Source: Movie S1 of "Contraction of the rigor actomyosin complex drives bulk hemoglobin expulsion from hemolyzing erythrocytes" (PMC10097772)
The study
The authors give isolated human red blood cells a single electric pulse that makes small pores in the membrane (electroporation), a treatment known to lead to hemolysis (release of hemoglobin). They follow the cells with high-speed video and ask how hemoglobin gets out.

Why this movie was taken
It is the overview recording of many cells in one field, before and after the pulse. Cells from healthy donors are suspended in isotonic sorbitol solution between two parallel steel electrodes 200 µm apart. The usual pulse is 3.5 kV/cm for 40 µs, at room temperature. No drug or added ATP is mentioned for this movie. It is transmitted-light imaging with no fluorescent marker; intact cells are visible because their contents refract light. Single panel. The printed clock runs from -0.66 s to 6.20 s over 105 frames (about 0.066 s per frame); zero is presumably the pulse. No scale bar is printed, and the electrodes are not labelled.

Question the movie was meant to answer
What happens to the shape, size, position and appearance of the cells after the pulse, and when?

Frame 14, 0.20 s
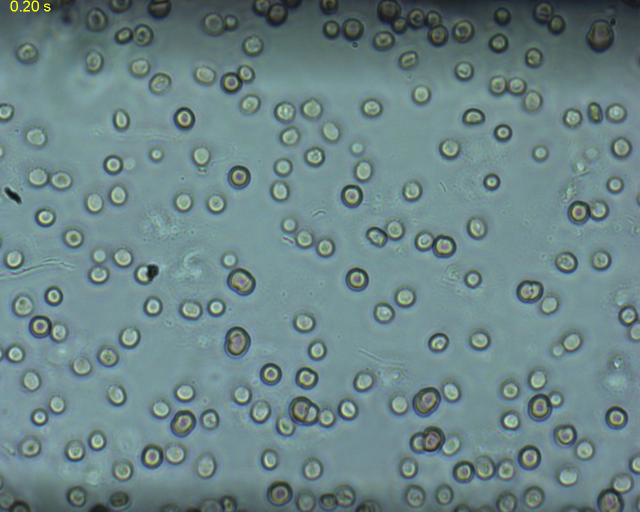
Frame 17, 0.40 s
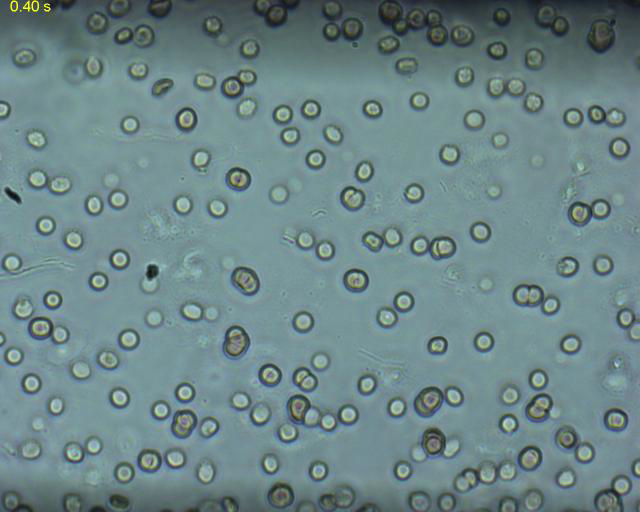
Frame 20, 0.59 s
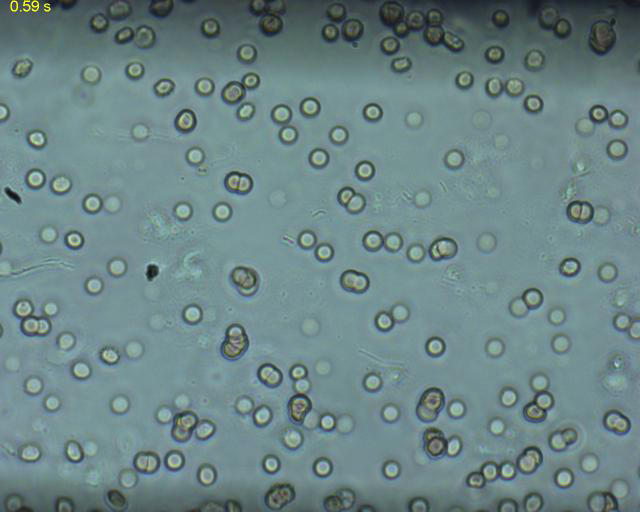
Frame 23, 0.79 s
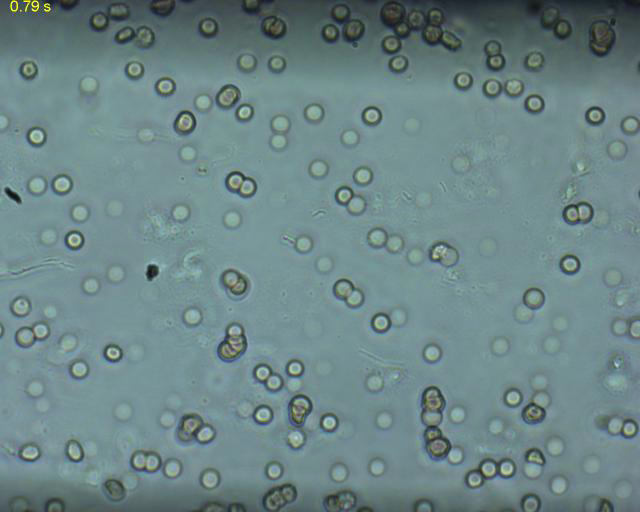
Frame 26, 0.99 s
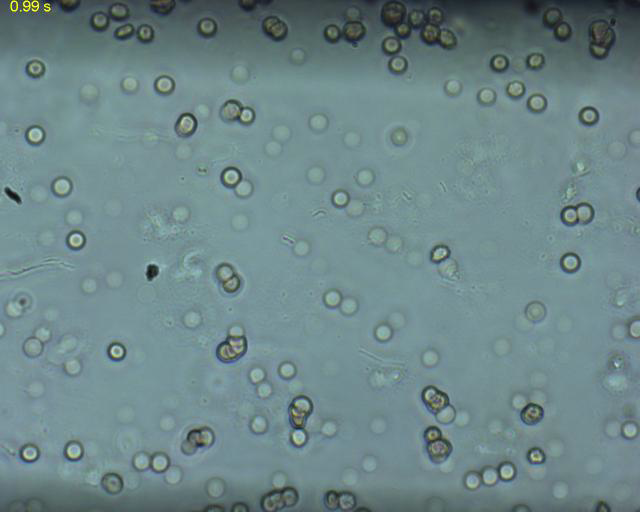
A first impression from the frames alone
Runs are biased toward one electrode, implying one dominant, polarity-selected hole. Seen: in my earlier tracking, 35 of 43 runs longer than half a diameter went toward the lower electrode and 3 toward the upper, while intact neighbours stayed put. Runs start seconds after a 40 µs pulse, so the cell must retain a memory of field direction. Inference: the resting potential adds to the field at one pole and subtracts at the other, so one pole may keep the weaker patch that later opens. Exceptions exist: a late cell near the upper electrode ran toward that electrode, and a cluster cell ran into the gap. The initial shared jolt points the same way as most runs, so early runs need drift correction.

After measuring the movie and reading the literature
Bursting red cells mostly shoot one way
After one electric pulse, 50 of 55 tracked bursting red blood cells in this one recording shot at least partly towards the same electrode, which fits the authors' own account of a main hole on one side of the cell, although the electrode signs are not marked and the deciding test was not done.

The test that would settle this claim, reversing the pulse, was not done in any available movie, and the electrode signs are not marked in S1 or in its still, Fig. S1A. So the direction is seen, and its cause is inferred.

Red cells hit by one pulse swell, then lose contrast while darting through the medium. I re-tracked the darts from the onset of fading. Of 55 mid-gap runs longer than about half a cell, 50 had a downward component; 38 pointed clearly down, none clearly up and 17 sideways. Subtracting the motion of cells that had not begun to lyse changed little (37, 0, 18). The result held at every length cut-off, 30 of 32 for the longest runs, and in both halves of the gap. The camera was fixed, and the tracker did find upward runs beside the upper electrode, 3 of 13.

The first reader's picture needs correcting. The runs form a broad cone. Neighbours did not stay put at first: most cells that lysed later also slid downward in the first 0.2 s, unequally. Drift in later run windows was near zero, so it does not make the later runs biased.

The idea is mainly the authors' own. They report that electroporated cells creep towards the anode before lysis, explain it by a jet through the largest pore at the cathode-facing pole, and say in the supplement that this pore becomes the hemolytic hole. Two example cells show the plume behind the moving cell.

Several measurements speak against a general rule. In movie S2 about four of five runs do not go down-image. Fig. 2C3 shows four scattered runs, Fig. 2B2 shows the hole turning with the cell, and Fig. 1K shows a run pointing right and slightly up. Movie S4 cannot separate drift from propulsion. I first found that a cell's own creep predicted its run, but this failed when only runs over 10 px were used, so I dropped it. Late runs remained biased, 8 of 9, but nine runs cannot show that the bias never fades.

The resting-potential mechanism is untested; published uptake studies disagree on which pole dominates, and one line of work proposes larger pores on the cathode side. What is left beyond the paper is a count from one recording: lytic runs, not only the creep, mostly share one direction.

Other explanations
1. Bulk flow or chamber drift: 5% for late runs, possibly a contributor in the first 0.2 s. For: early motion is shared and downward. Against: fixed camera, near-zero median motion of intact cells in later run windows, 37 of 55 still down after subtraction, uneven early displacements.

2. Tracking artefact or pre-lysis creep counted as a run: 10% as a full explanation. For: the onset rule is approximate; 17 of 72 events give no direction. Against: median speed rises from about 1 to 3-4 px/frame at onset; bias holds and slightly strengthens for runs over 20 px, 30 of 32.

3. Anode-facing dominant hole, lower electrode being the cathode: 10-15%. Not excluded, because polarity is unlabelled. Against: the paper states the opposite geometry and a cathode-side protrusion.

4. Bias peculiar to this recording or to short delays, lost when cells rotate: 40%, compatible with the best account. For: S2 and Fig. 2C3. Against: 8 of 9 runs at 1 s or later still downward, but only 9.

5. Electrophoresis, settling or tilt: under 3% each. The pulse lasts 40 µs, and pre-pulse drift is 0.08 px over frames 1-10.

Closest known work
PMC10097772 (source; opened, text in large part, all main figures): the nearest known result. Same cells and pulse, cathode-facing hole, anode-directed creep. What is left as new is only a population count of lytic-run direction in S1.

PMC5910485 (passages opened): reviews anode- versus cathode-side entry, the resting-potential argument, and Tekle's few large cathodic versus many small anodic pores. Dye uptake in U-937 cells; no lysis or propulsion.

PMC8588460 (passages opened): calcium uptake greater at the cathode-facing pole for 1-100 µs pulses in H9c2 cells; tabulates cathode-side transport in red-cell ghosts (Sowers 1988) and discusses Saulis 1993. No propulsion.

Jet-driven motion of lysing red cells (Marsden 1981, Zade-Oppen 1998): known only as cited in the source, not opened.

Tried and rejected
Own pre-lysis direction predicting the run: p 0.017 at first, but 0.14-0.23 one-sided when only runs over 10 px are used. Dropped as support.

Averaging 42 isolated cells to see a cathode-side tip: asymmetry was present before the pulse and centring was unstable, so not used.

Decay of the bias with delay: none detected, but the late interval is wide.

S4 as a replicate: drift not separable. The S2 linker broke on fast runs, so directions were read from frames. The first onset script crashed and was corrected. Polarity reversal cannot be tested here.

